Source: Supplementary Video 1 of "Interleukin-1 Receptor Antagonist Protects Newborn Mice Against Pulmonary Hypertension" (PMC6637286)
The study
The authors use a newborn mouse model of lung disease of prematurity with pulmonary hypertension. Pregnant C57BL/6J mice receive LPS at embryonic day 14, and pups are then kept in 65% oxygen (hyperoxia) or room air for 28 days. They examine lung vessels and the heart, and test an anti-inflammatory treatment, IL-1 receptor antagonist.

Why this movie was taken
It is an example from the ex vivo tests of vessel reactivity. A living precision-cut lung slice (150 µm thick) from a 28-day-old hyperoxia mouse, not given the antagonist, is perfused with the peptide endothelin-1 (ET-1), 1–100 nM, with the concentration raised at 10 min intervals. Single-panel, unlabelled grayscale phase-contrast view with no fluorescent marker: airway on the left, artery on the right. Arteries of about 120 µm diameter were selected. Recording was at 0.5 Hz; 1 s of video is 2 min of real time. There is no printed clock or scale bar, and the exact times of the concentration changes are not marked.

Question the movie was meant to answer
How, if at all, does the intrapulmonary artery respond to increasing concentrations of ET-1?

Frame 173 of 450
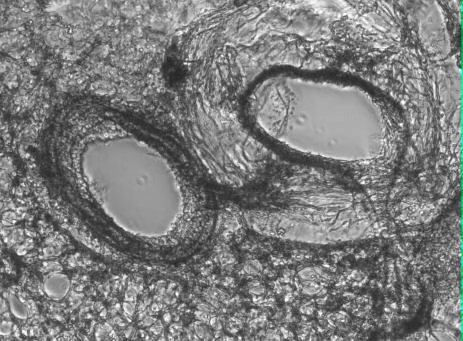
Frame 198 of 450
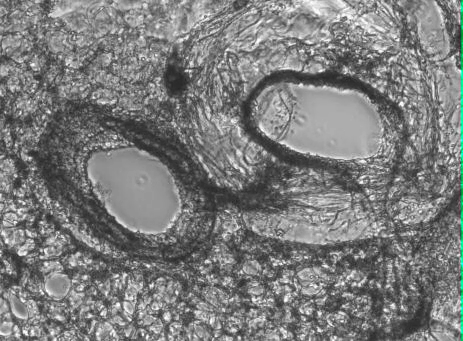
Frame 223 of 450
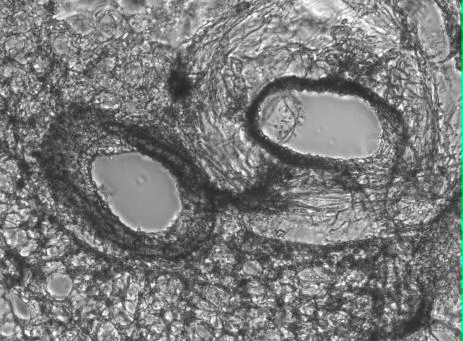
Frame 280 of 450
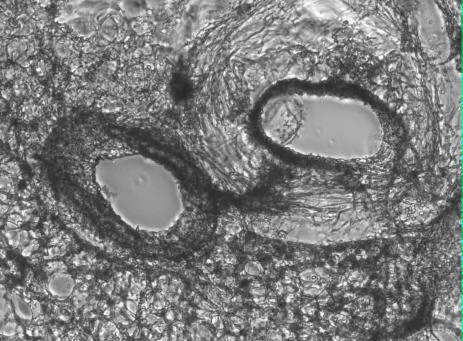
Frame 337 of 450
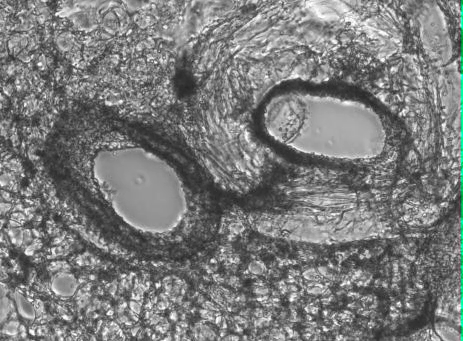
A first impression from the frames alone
The airway muscle switches repeatedly between a narrow and a wider calibre, pauses, then stops cycling. Seen: the lumen reopens near 168, stays narrowed with no large swing to about 280, then reopens near 288, 343 and 384 before settling small after about 403. Frames 347 and 385 have similarly large lumens, while 308, 360 and 411 are small, so it looks like switching between two preferred calibres. Dense tissue above follows the swings; far alveoli do not. The whole ring takes part. Known: agonists can drive calcium oscillations in lung-slice smooth muscle, but in individual cells these are usually much faster than these swings. Inference: a slow rhythm synchronises the ring, perhaps through store refilling, membrane potential, gap junctions or pulsed prostanoid or nitric oxide release. Cycling that comes and goes could mark an ET-1 range in which the muscle is unstable.

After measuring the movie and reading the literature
A narrowing airway reopens four times under endothelin
In one living mouse lung slice given rising endothelin, an airway that was tightening partly reopened and closed again four times at irregular intervals, and in three of the four the artery beside it did not widen measurably.

The key controls are missing: there is no vehicle movie, constant dose, flow log or second slice, and the only other movie is an angiogram. What follows is one airway.

The movie was made to watch an artery constrict under endothelin-1. The airway beside it shrinks further, to about a third of its starting area against 56% for the artery. On the way it reopens four times, near frames 168, 288, 343 and 384, by 23, 23, 58 and 49% over the preceding trough. All four exceed the fluctuation in quiet stretches of the same movie, with two segmentations. At each the wall moves outward in every direction while focus elsewhere stays steady, so this is not drift or defocus. Nearby lung tissue is dragged along; only the lower-right field stays nearly still.

Two parts of the first reading fail. Two preferred sizes are not shown: the first peak is larger, and middle sizes are about as common as in a smooth wave. Nor is there a regular rhythm: gaps are 120, 54 and 42 frames.

The artery splits the events. In 3 of 4 (168, 343, 384) it shows no bump above its own quiet range. At 288 it clearly widens with the airway. It also widens at 203, where the airway bump is within noise. These two artery events are 85 frames apart, near the 10-minute dosing step if a frame is about 8 s, which is inferred. I suspect solution changes there.

For the other three, unsteady tone in the airway's own muscle is the best reading, at about even odds. Evidence against must be stated: airway and artery traces correlate positively around 168 and 384, though the artery's amplitude is small; and sharp one-frame tissue jumps suggest some slipping of the slice, perhaps under a holding mesh like that in the group's earlier protocol. A flow disturbance felt only by the airway is possible. Calcium cycling, gap junctions and released relaxants are untested.

The paper's text and Fig 3 cover arteries only; Fig 4 is fixed tissue, and the supplements are unrelated. The nearest opened paper, PMC1459146, reports twitching rather than held contraction of mouse slice airways at low methacholine. What remains new is the agonist, the slow whole-ring swing and the mismatch with the artery. A key 2005 study could not be opened, so novelty is provisional.

Next: constant endothelin with logged flow, vehicle alone, then calcium imaging and cyclooxygenase or nitric oxide blockade.

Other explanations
1. Perfusion or solution-change disturbance (about 32% as cause of most airway reopenings; about 65% for the shared events at 203 and 288). For: artery bumps above its quiet range at exactly these two, followed by joint contraction at 204-213 and 289-297, 85 frames apart, near the inferred dosing interval; gravity-fed, stepped perfusion. Against: 168, 343 and 384 lack an artery bump and do not fit the 85-frame spacing. A disturbance felt only by the airway is possible.
2. Mechanical slip or adhesion of the slice (about 13%). For: one-frame jumps in the upper-left tissue at 116, 170, 284 and 348; the group's earlier protocol covers slices with a mesh. Against: most reopening is gradual, and opposite walls move apart, which one-sided pulling would not give.
3. Focus, drift or segmentation (about 2%). Against: two segmentations agree, all-round wall motion, steady remote focus.
4. Switching between two stable sizes, or a regular pacemaker (about 3%). Against: unequal peaks, irregular gaps, occupied mid-range. Four events are too few to exclude a noisy oscillator.
Bursts of prostanoid or nitric oxide, store cycling and gap-junction coupling are sub-mechanisms of the best reading; all untested.

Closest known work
NEAREST OPENED: PMC1459146 (passages): mouse lung slices; 10 nM methacholine narrows airways by 'twitching rather than a sustained contraction', while 100 nM and above gives a stable size. Same: unsteady airway calibre under an agonist. Left as new: ET-1, minute-scale whole-ring reopening during a continuing dose series, and a neighbouring artery without matching widening in 3 of 4 events. It also reports transient relaxation with recontraction, but after isoproterenol.
Other papers opened in passages: PMC10228656 (review, ET-1 contracts slice airways; no slow swings in passages read); PMC4989902 (airway contraction strains nearby lung unevenly); PMC3995634 (similar chamber, mesh, gravity flow); PMC5081476 (ET-1 in rat trachea, no swings found); PMC7998377 (LPS plus hyperoxia slices, no oscillation found). Term searches only: PMC10279852, PMC7160136. 
NOT opened: PMC2234076 (Perez and Sanderson 2005, unavailable), from memory a likely close match for slow KCl-induced twitching; PMC4493131 (abstract only), prenatal airway peristalsis persisting until birth.

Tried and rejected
First segmentation leaked in frames 1-31 and was replaced. Focus and drift rejected. Two-state and regular-rhythm claims not supported. Artery-driven passive motion rejected for 3 of 4 events. My earlier inclusion of a fifth small airway bump at 203 was dropped: it is within the airway's quiet range. 'Independent of the artery' was narrowed because trace correlations at 168 and 384 are positive.

